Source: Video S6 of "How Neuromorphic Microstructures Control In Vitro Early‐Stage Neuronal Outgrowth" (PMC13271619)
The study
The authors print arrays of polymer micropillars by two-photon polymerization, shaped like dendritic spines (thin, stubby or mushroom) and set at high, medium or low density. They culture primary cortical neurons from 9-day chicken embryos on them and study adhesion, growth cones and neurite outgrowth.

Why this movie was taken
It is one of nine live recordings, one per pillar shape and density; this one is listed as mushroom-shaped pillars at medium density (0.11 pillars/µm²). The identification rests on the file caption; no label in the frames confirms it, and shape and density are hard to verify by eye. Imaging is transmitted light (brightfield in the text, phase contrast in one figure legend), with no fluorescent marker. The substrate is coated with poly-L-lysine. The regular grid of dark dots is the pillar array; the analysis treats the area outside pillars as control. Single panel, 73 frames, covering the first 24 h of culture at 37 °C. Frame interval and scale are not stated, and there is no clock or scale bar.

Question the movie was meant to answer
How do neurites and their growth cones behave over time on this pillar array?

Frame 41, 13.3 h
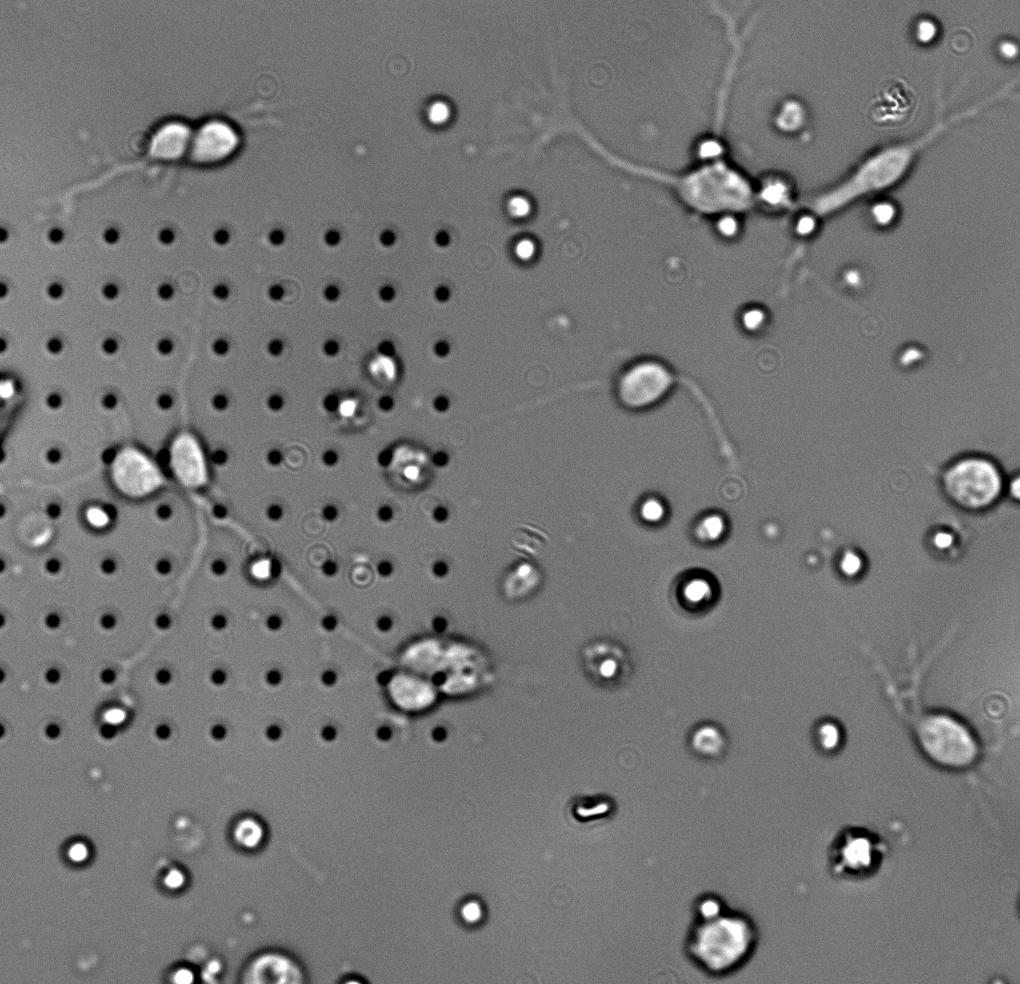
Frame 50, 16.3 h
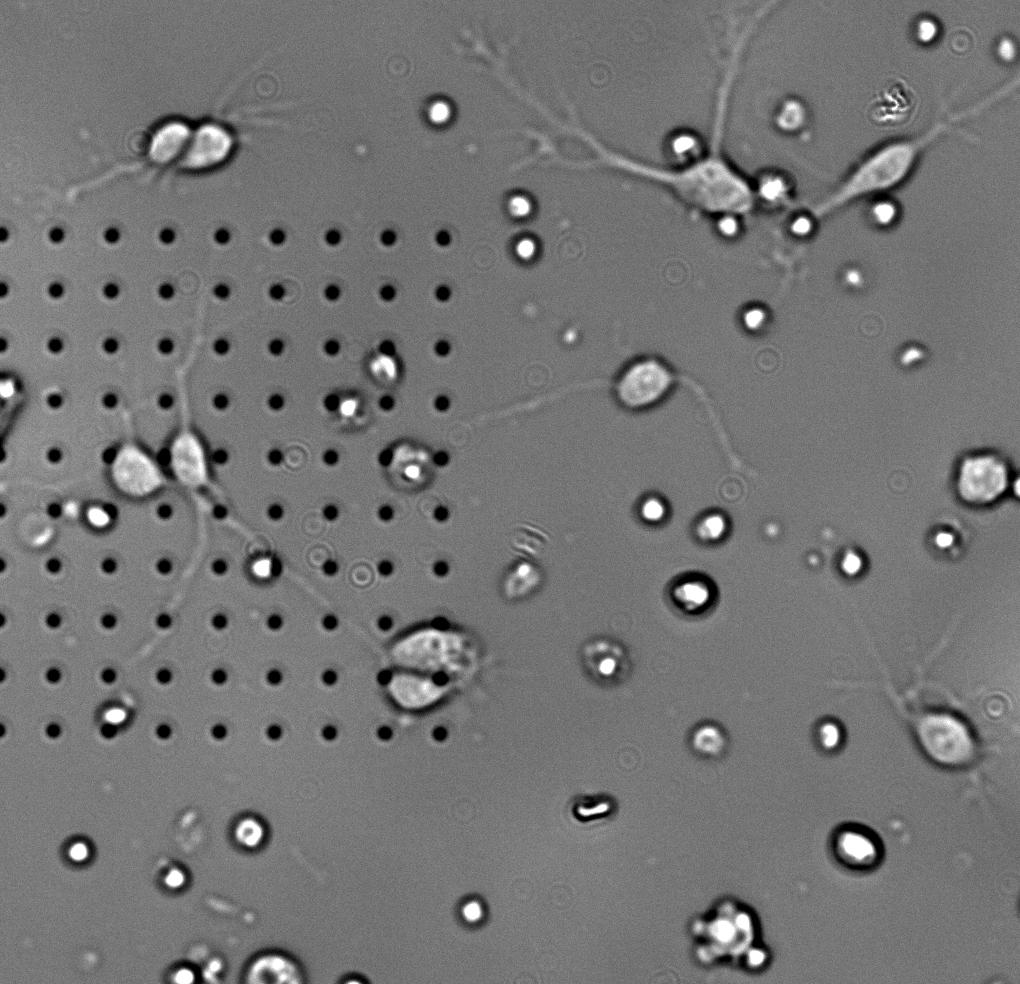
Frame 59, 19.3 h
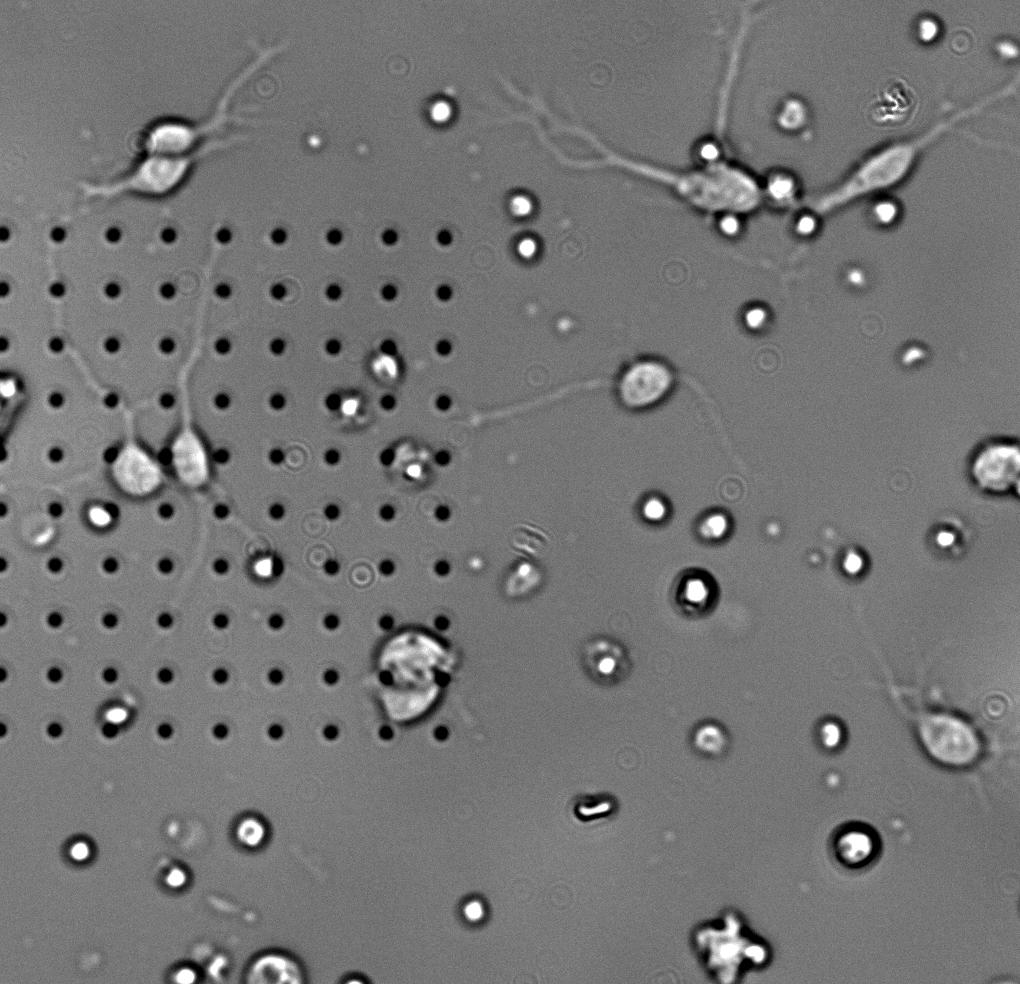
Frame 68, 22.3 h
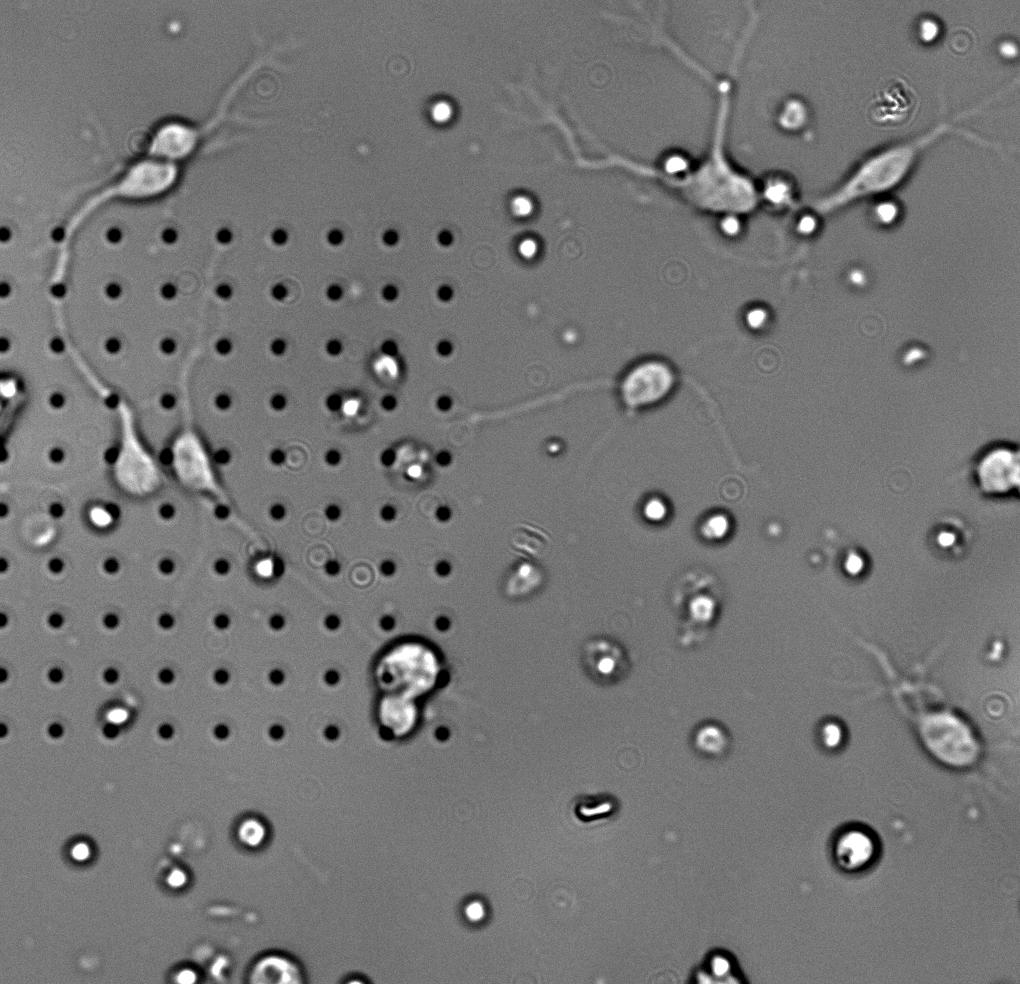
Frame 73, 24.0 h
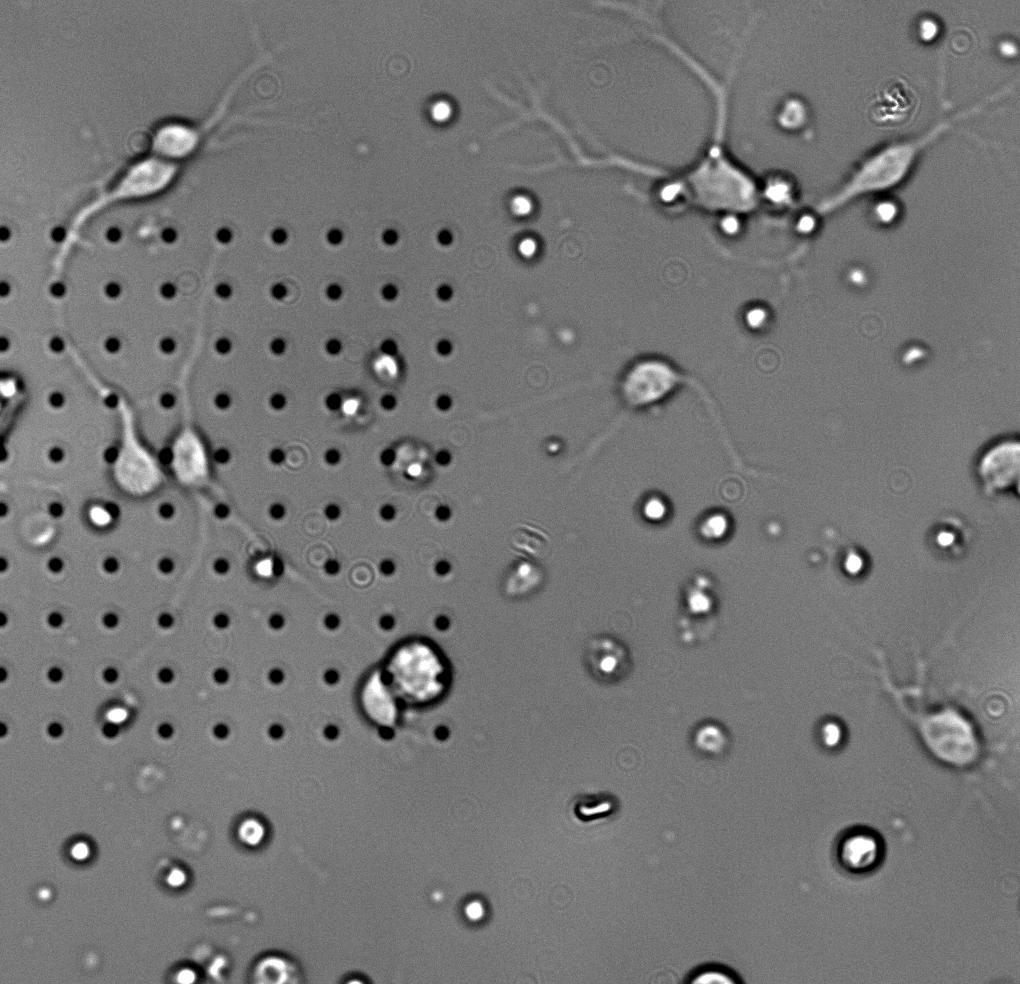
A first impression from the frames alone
Paired somata pivot just as a neurite from the array reaches their process. Seen: the pair stayed side by side for over 18 h, then swung to a stacked arrangement between about 18.7 and 19.3 h. The left array neuron's new neurite climbed to the top pillar row at about 19.0 h, where it nears or meets the pair's process, and the lower cell then tapers along that line. The notes describe the pivot and the meeting but do not link their timing. Inference: a new neurite-neurite contact may pass tension back to the somata and reorient the pair. Alternatives are traction from the pair's lengthening outer neurite, or coincidence.

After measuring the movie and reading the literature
Touching neurons rearrange as a neighbour's fibre arrives
In one pair of touching nerve cells the cell bodies rearranged within about 20 minutes, in the same interval in which a neighbour's fibre came close to their process, but this single event cannot show that the fibre caused it.

The deciding tests could not be run: nothing here was cut or labelled, and frames are 20 minutes apart. What follows is one event in one pair.

Two touching neurons above the pillar array lie side by side for 19 h and are stacked one frame later. This is real: the pair axis is near horizontal to frame 58, 64 degrees at frame 59, then 46-55 degrees to the end, with sub-pixel drift.

The timing reported by the first reader largely holds. At frame 57 the neurite from the array leans away from the pair's process; at frame 58 it has switched to the pillar beside that process's tip. In the same interval the pair's centroid moves about 10 pixels towards the junction. The order cannot be resolved, and touch itself is not shown because the pillar hides the meeting point.

'Pivot' may be the wrong picture. Cell sizes suggest that the right soma slid beneath the left one into the process, but sizes overlap in some frames, and a turn of the pair with a shift would need shorter paths.

Cause is untested. Against a pull from the new contact: the right soma extended towards the process before the gap closed; the process looks wavy at frame 58 and weakly continuous at frame 59; one soma in S3 jumped about 50 pixels without a new neurite arriving at that end; and one new link in S4 caused no comparable jump. For it: the coincidence itself, and slower soma approach along links in 2 of 4 other movies, S5 and S9. Evidence against my own reading: the early extension relaxed at frame 57, and similar dips at frames 48-50 led to nothing for about 3 h, so early deformation is not predictive; the S3 soma has other contacts. Later thickening of the tract helps neither side, since it was already bright before the gap closed and faded by frame 73. The outer neurite does not lengthen and lies opposite to the motion, so it is an unlikely driver.

The paper's text passages, Figs 1 and 2 and supplement captions do not describe soma movement; the image of Fig. S7, which shows this condition, could not be displayed. Soma translocation triggered by process tension (PMC11790904) and tension-driven clustering of linked neurons (PMC3904852) are known. What remains new is a single coincidence, absent from the crops examined in 4 other movies. Imaging every minute and cutting the incoming neurite would decide it.

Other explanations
(1) New contact passes tension and triggers the move (about 30%, 1 event). For: gap closure and onset share one 20 min interval; movement is towards the junction; linked somata draw together in S5 and S9; the array soma later tapers along the tract. Against: contact itself unproven, slack-looking process at f58, weak continuity at f59, one S4 link without a jump, one S3 jump without a new arrival. Later tract thickening is weak support: contrast below the second pillar was already 20.8 at f57, before the gap closed, varied from 6.9 to 30.6 afterwards and was 10.7 at f73. (2) The pair's movement and the neurite's re-routing share a cause, or the pair's process captures the neurite (about 6%): the process tip was near that pillar from f44 and order cannot be resolved. (3) Outer neurite pulls (under 3%): it does not lengthen and lies opposite to the motion. (4) Artefact (under 2%): drift small; no field-wide change at f58-59 in five movies, although the S3 jump has the same frame number, which I treat as coincidence.

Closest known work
Nearest: PMC11790904 (opened at passages): process extension raises membrane tension and triggers soma translocation in migrating olfactory interneurons. Same: a saltatory soma step into a process. Different: cell type, mechanism tested, no incoming neurite. PMC3904852 (opened at passages): tension along neurites between connected locust neurons draws somata into clusters. Same: linkage tension moving cell bodies. Different: invertebrate, daily images, days rather than minutes. Only abstracts seen: PMC7490296, PMC5478281 on axon zippering. Anava 2009, PMC2717249, could not be opened. Left as new: only the one-interval coincidence of an arriving neurite with a paired-soma rearrangement, in one pair.

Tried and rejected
Drift, jolt and repeated frames rejected. Outer-neurite traction rejected. Axis angle alone misses the onset, since the centroid moves a frame earlier. Soma area and brightness overlap too much for firm identity. Tail brightness fluctuates before the event, so it is weak evidence. Fixed-segment ridge contrast fails on the pair's process after f59 because the soma halo enters it, so slack and continuity were judged by eye. In S3 the tracked blob shrinks after f58 and the soma was already shifting from f53, so 50 px is approximate. An earlier wording that called the S5 and S9 movements abrupt was dropped: they take several frames.

